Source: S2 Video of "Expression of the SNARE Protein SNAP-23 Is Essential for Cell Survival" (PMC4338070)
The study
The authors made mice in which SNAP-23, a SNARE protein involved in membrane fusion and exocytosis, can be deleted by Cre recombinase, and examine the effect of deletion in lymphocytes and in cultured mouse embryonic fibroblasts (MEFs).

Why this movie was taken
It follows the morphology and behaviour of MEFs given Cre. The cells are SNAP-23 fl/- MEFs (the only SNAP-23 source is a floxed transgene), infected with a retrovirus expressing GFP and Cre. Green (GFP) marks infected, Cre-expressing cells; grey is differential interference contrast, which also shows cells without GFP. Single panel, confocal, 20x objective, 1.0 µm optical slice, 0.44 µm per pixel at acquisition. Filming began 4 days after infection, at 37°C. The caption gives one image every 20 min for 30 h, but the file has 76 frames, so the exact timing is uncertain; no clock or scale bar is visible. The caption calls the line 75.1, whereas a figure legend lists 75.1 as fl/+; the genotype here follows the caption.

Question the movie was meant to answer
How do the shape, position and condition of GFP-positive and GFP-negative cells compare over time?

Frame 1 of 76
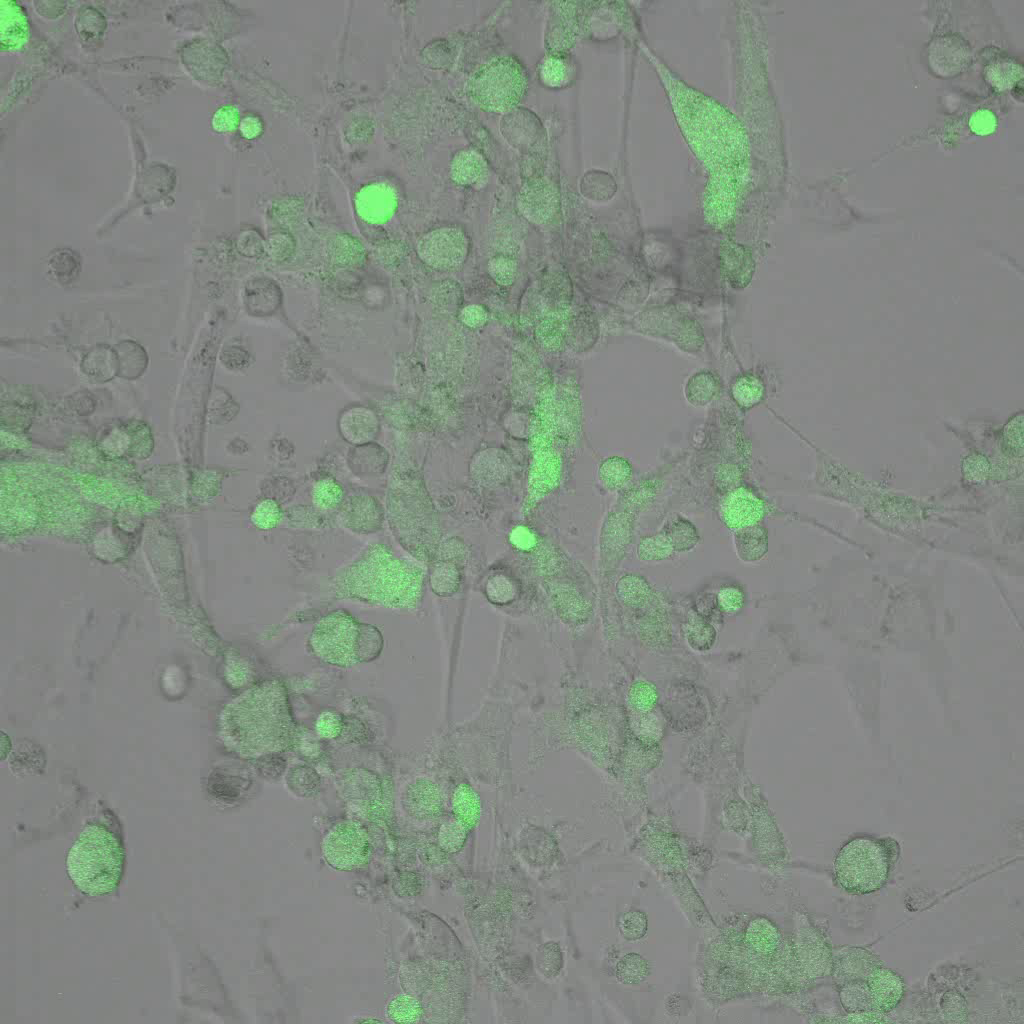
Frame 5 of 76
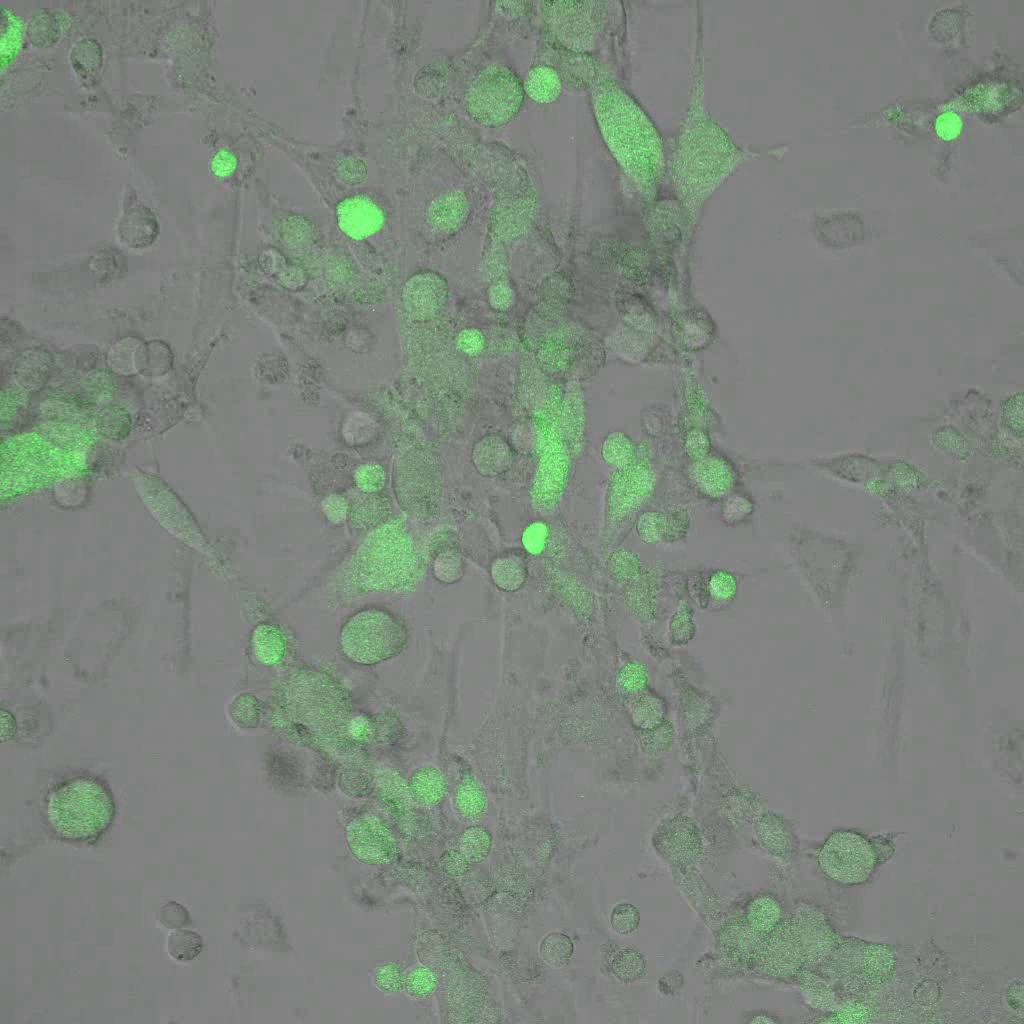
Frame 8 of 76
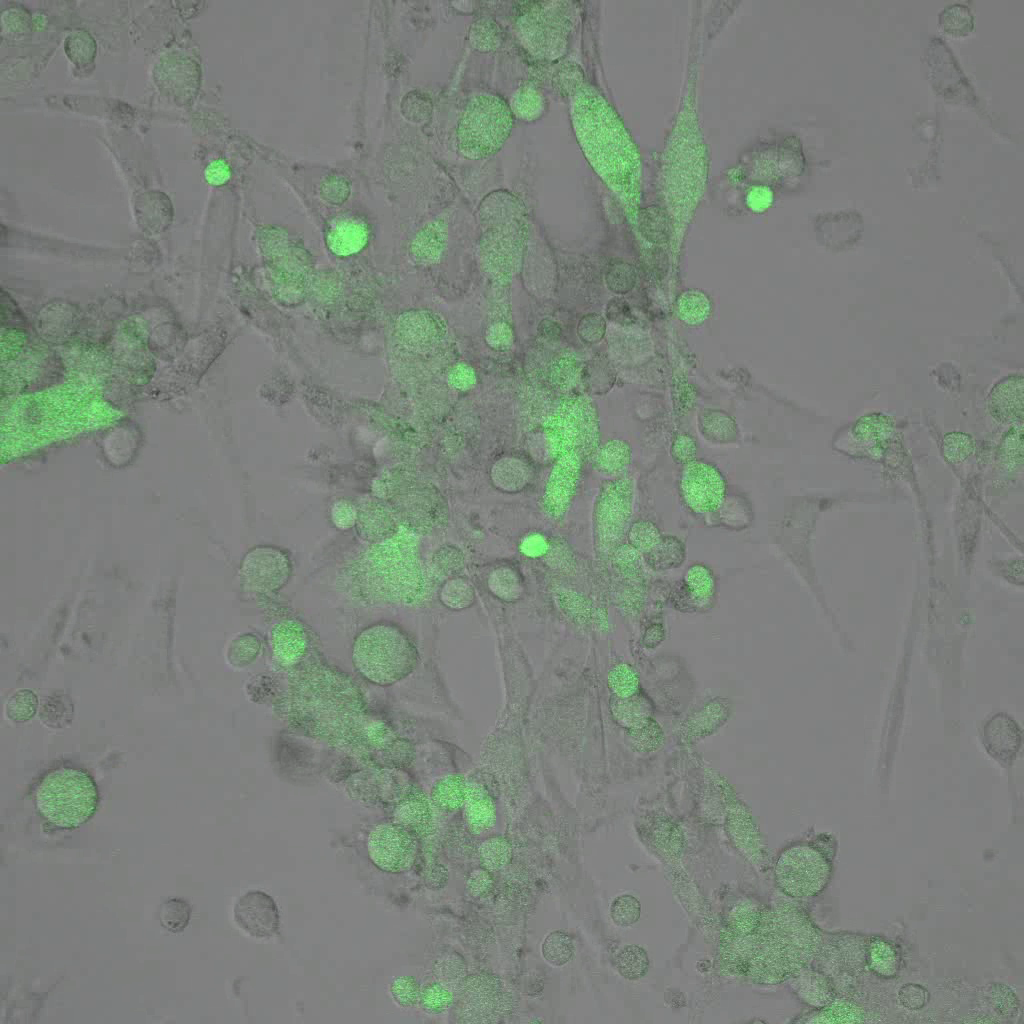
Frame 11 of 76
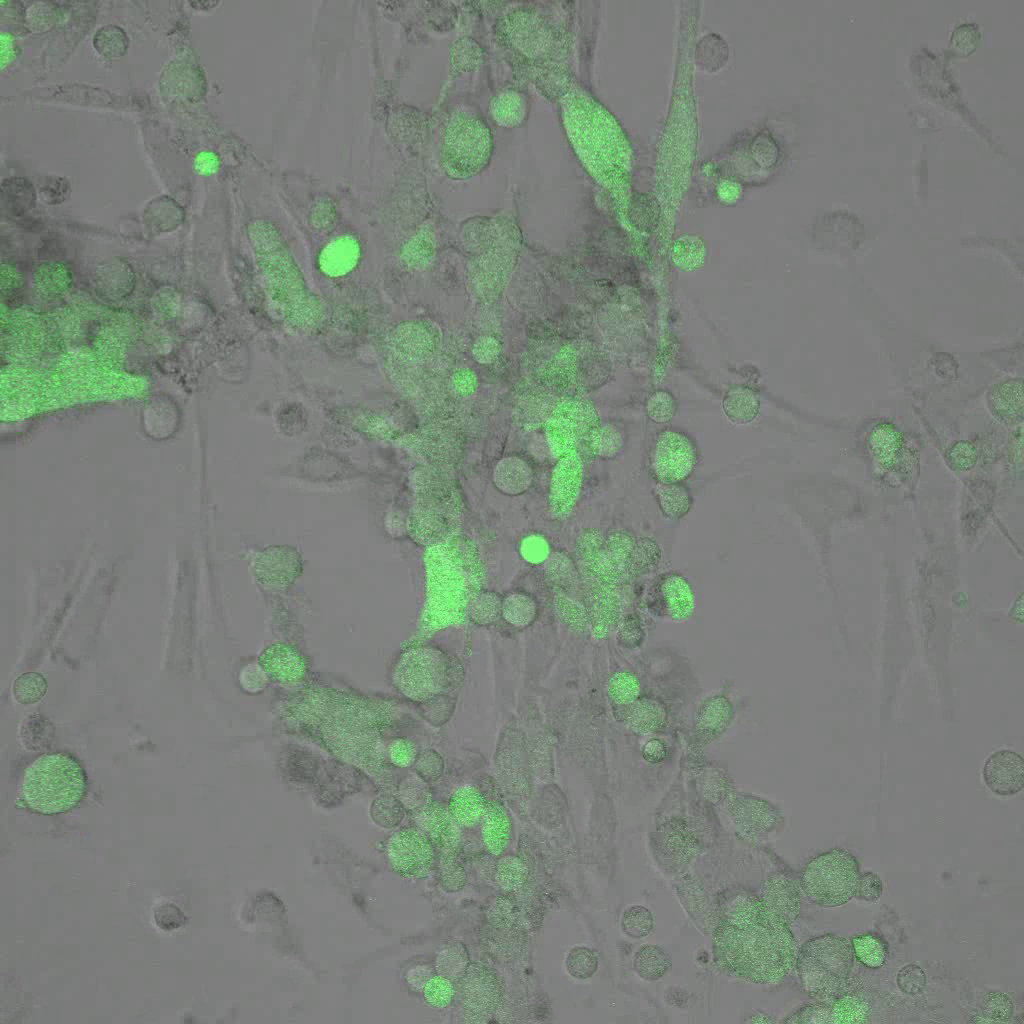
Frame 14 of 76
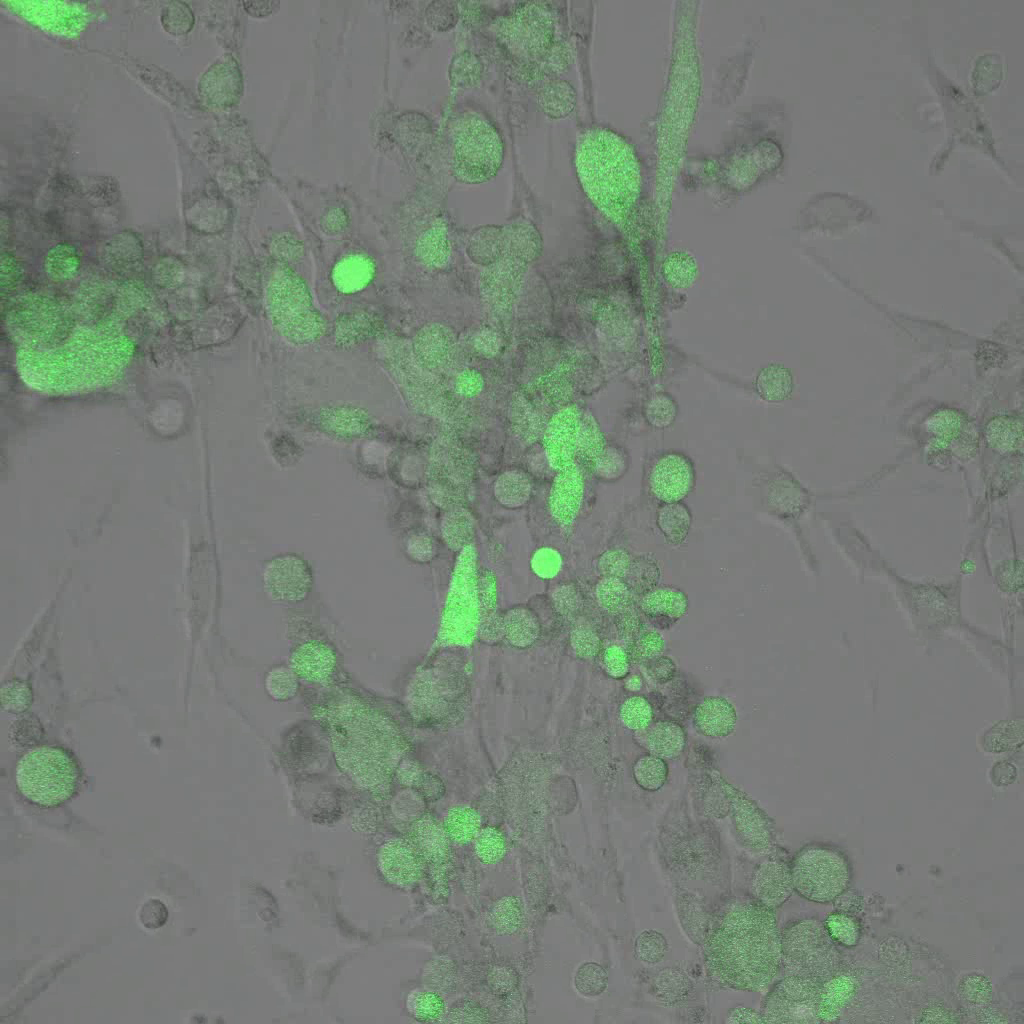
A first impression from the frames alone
Rounding precedes loss of integrity by many hours, with a long smooth, GFP-retaining stage. Seen: the teardrop cell is round by frame 42 and loses GFP only by frame 66. The right-hand cell is round at frame 35 and breaks into unequal bodies at frame 50. The brightest central cell is round by about frame 35 and fails from frame 44. The brightest aggregate sphere stays smooth from about frame 56 to 71. The cell freed by frame 69 is still intact at frame 76. Inference: death may follow loss of anchorage (anoikis-like) rather than cause the rounding, with a variable lag. This places adhesion failure upstream and can be measured per cell.

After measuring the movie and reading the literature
SNAP-23-deleted cells round hours before losing GFP
In three hand-followed fibroblasts given Cre to remove the fusion protein SNAP-23, the cell was a smooth ball holding its green contents for about four to nine hours and then lost at least half of the signal within one frame; whether loss of grip causes the death was not tested.

What could not be tested comes first. The movies carry no membrane dye, annexin V, caspase or adhesion marker, so the proposal that loss of grip causes the death stays open. An unbiased lag distribution was attempted and failed: most of 41 automatic tracks inspected ended through lost identity.

What is seen is narrower. A fibroblast that is dying can become a ball before its contents leak. Of the reader's five cells, two show a round stage followed by abrupt GFP loss, and only one shows the whole course from spread to round to loss. That teardrop cell is spread at frame 34 and round at 42. Its GFP is level to 65 and about halves at 66, while a sphere nearby stays bright, a lag of about 24 frames, or 8-9.5 h. It keeps about half of its disk signal, so full emptying is not shown. The left-margin sphere is smooth from frame 4 and falls from 55 to 13 between 16 and 17, leaving a granular ghost. One cell in S1 falls from about 20 to 6 between 51 and 52. A further cell that leaves the aggregate by 69 is intact at 76. Sharp round GFP cells are plentiful early in both knockout movies and rare in both fl/+ Cre movies, with one line per genotype and no lag measured in the controls.

The other three cells do not support the claim as written. The right-hand cell splits at frame 50 into two smooth GFP-filled bodies with no GFP drop, perhaps a delayed unequal division, although two ordinary cells here split within about three frames of rounding. The central cell is saturated and may leave the optical slice. The aggregate sphere enters focus at 54-56, so its rounding was not seen.

For cause, blocking SNAP23 impairs spreading in other cells, so adhesion failure is plausible. But apoptosis also rounds cells, and Fig 6E shows most PI-negative Cre-expressing cells to be annexin V-positive, an intact but dying population that could be these balls. I favour rounding as an early part of apoptosis (about 55%) over anoikis (about 25%).

The source paper reports the death, shrivelling and clumping and says the mechanism is unsettled. Only the timing in three cells is added, and a round intact stage before lysis is ordinary in apoptosis (established knowledge). The deciding test is to film annexin V, a caspase reporter and an impermeant dye, with and without a caspase inhibitor.

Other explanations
(a) Adhesion failure first, then anoikis (the reader's view), about 25%. For: inhibitory SNAP23 reduces spreading, and blocking its complex impedes integrin delivery, in other cells; rounding comes first. Against: apoptosis also rounds cells, so order does not give cause; many round cells sit in cell aggregates; no adhesion marker. (b) Independent effects of failed secretion, such as loss of survival receptors or ER/Golgi stress, about 15%; the paper suggests a failed trafficking event without testing it. (c) Prolonged mitotic rounding or delayed cytokinesis, about 5% as the general cause, perhaps 40% for the right-hand cell. For: two smooth bodies at frame 50. Against: 2 GFP-negative cells in the same field go from rounding to splitting in about 2-3 frames, against 15 here, and the cell moves and deforms while compact. (d) Depth artefact of the 1 um slice: about 10% for the teardrop, 5% for the left sphere and the S1 cell, whose outlines stay visible as rough ghosts; about 50% for the central cell.

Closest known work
Nearest opened paper: PMC4338070 (the source): same cells, same death, same intact PI-negative/annexin V-positive stage at population level. What is left as new is only per-cell timing in 3 cells. PMC2925818 (opened in passages): inhibitory SNAP23 constructs reduce lamellipodium extension and spreading, and blocking the SNAP23 complex impedes integrin delivery; supports a route to adhesion loss, but the passages read concern spreading, not death. PMC3066230 (abstract only): Snap23-null blastocysts die before implantation; no cell-level timing. PMC8720079 (abstract only): regulated membrane permeabilisation late in apoptosis; other cells and trigger. PMC6117259 (abstract only): blocking integrin binding triggers an anoikis pathway; no SNARE. A search for alpha-SNAP loss, integrin and apoptosis gave no direct match.

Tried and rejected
Unbiased lag distribution: tried and failed. Of 41 long round tracks inspected at their ends (22 main, 19 S1), most end because the cell jumped, merged or left focus, so they neither support nor refute the order beyond the hand-followed cells. The first automatic teardrop track lost the cell after frame 42 and was replaced by hand-placed positions. Repeated or spliced frames: none in the main, S1, S3, S4 or S5 files by frame difference; S6 not tested because the script ran out of memory. Field-wide intensity loss at the drops: rejected for the teardrop and the S1 cell by steady neighbours; for the left sphere only by a steady global green area, 0.063 at 16 and 0.061 at 17. Saturation prevents measuring GFP retention in the central cell and the aggregate sphere. The round-object detector requires sharp edges and may undercount in the controls, where GFP is dense.

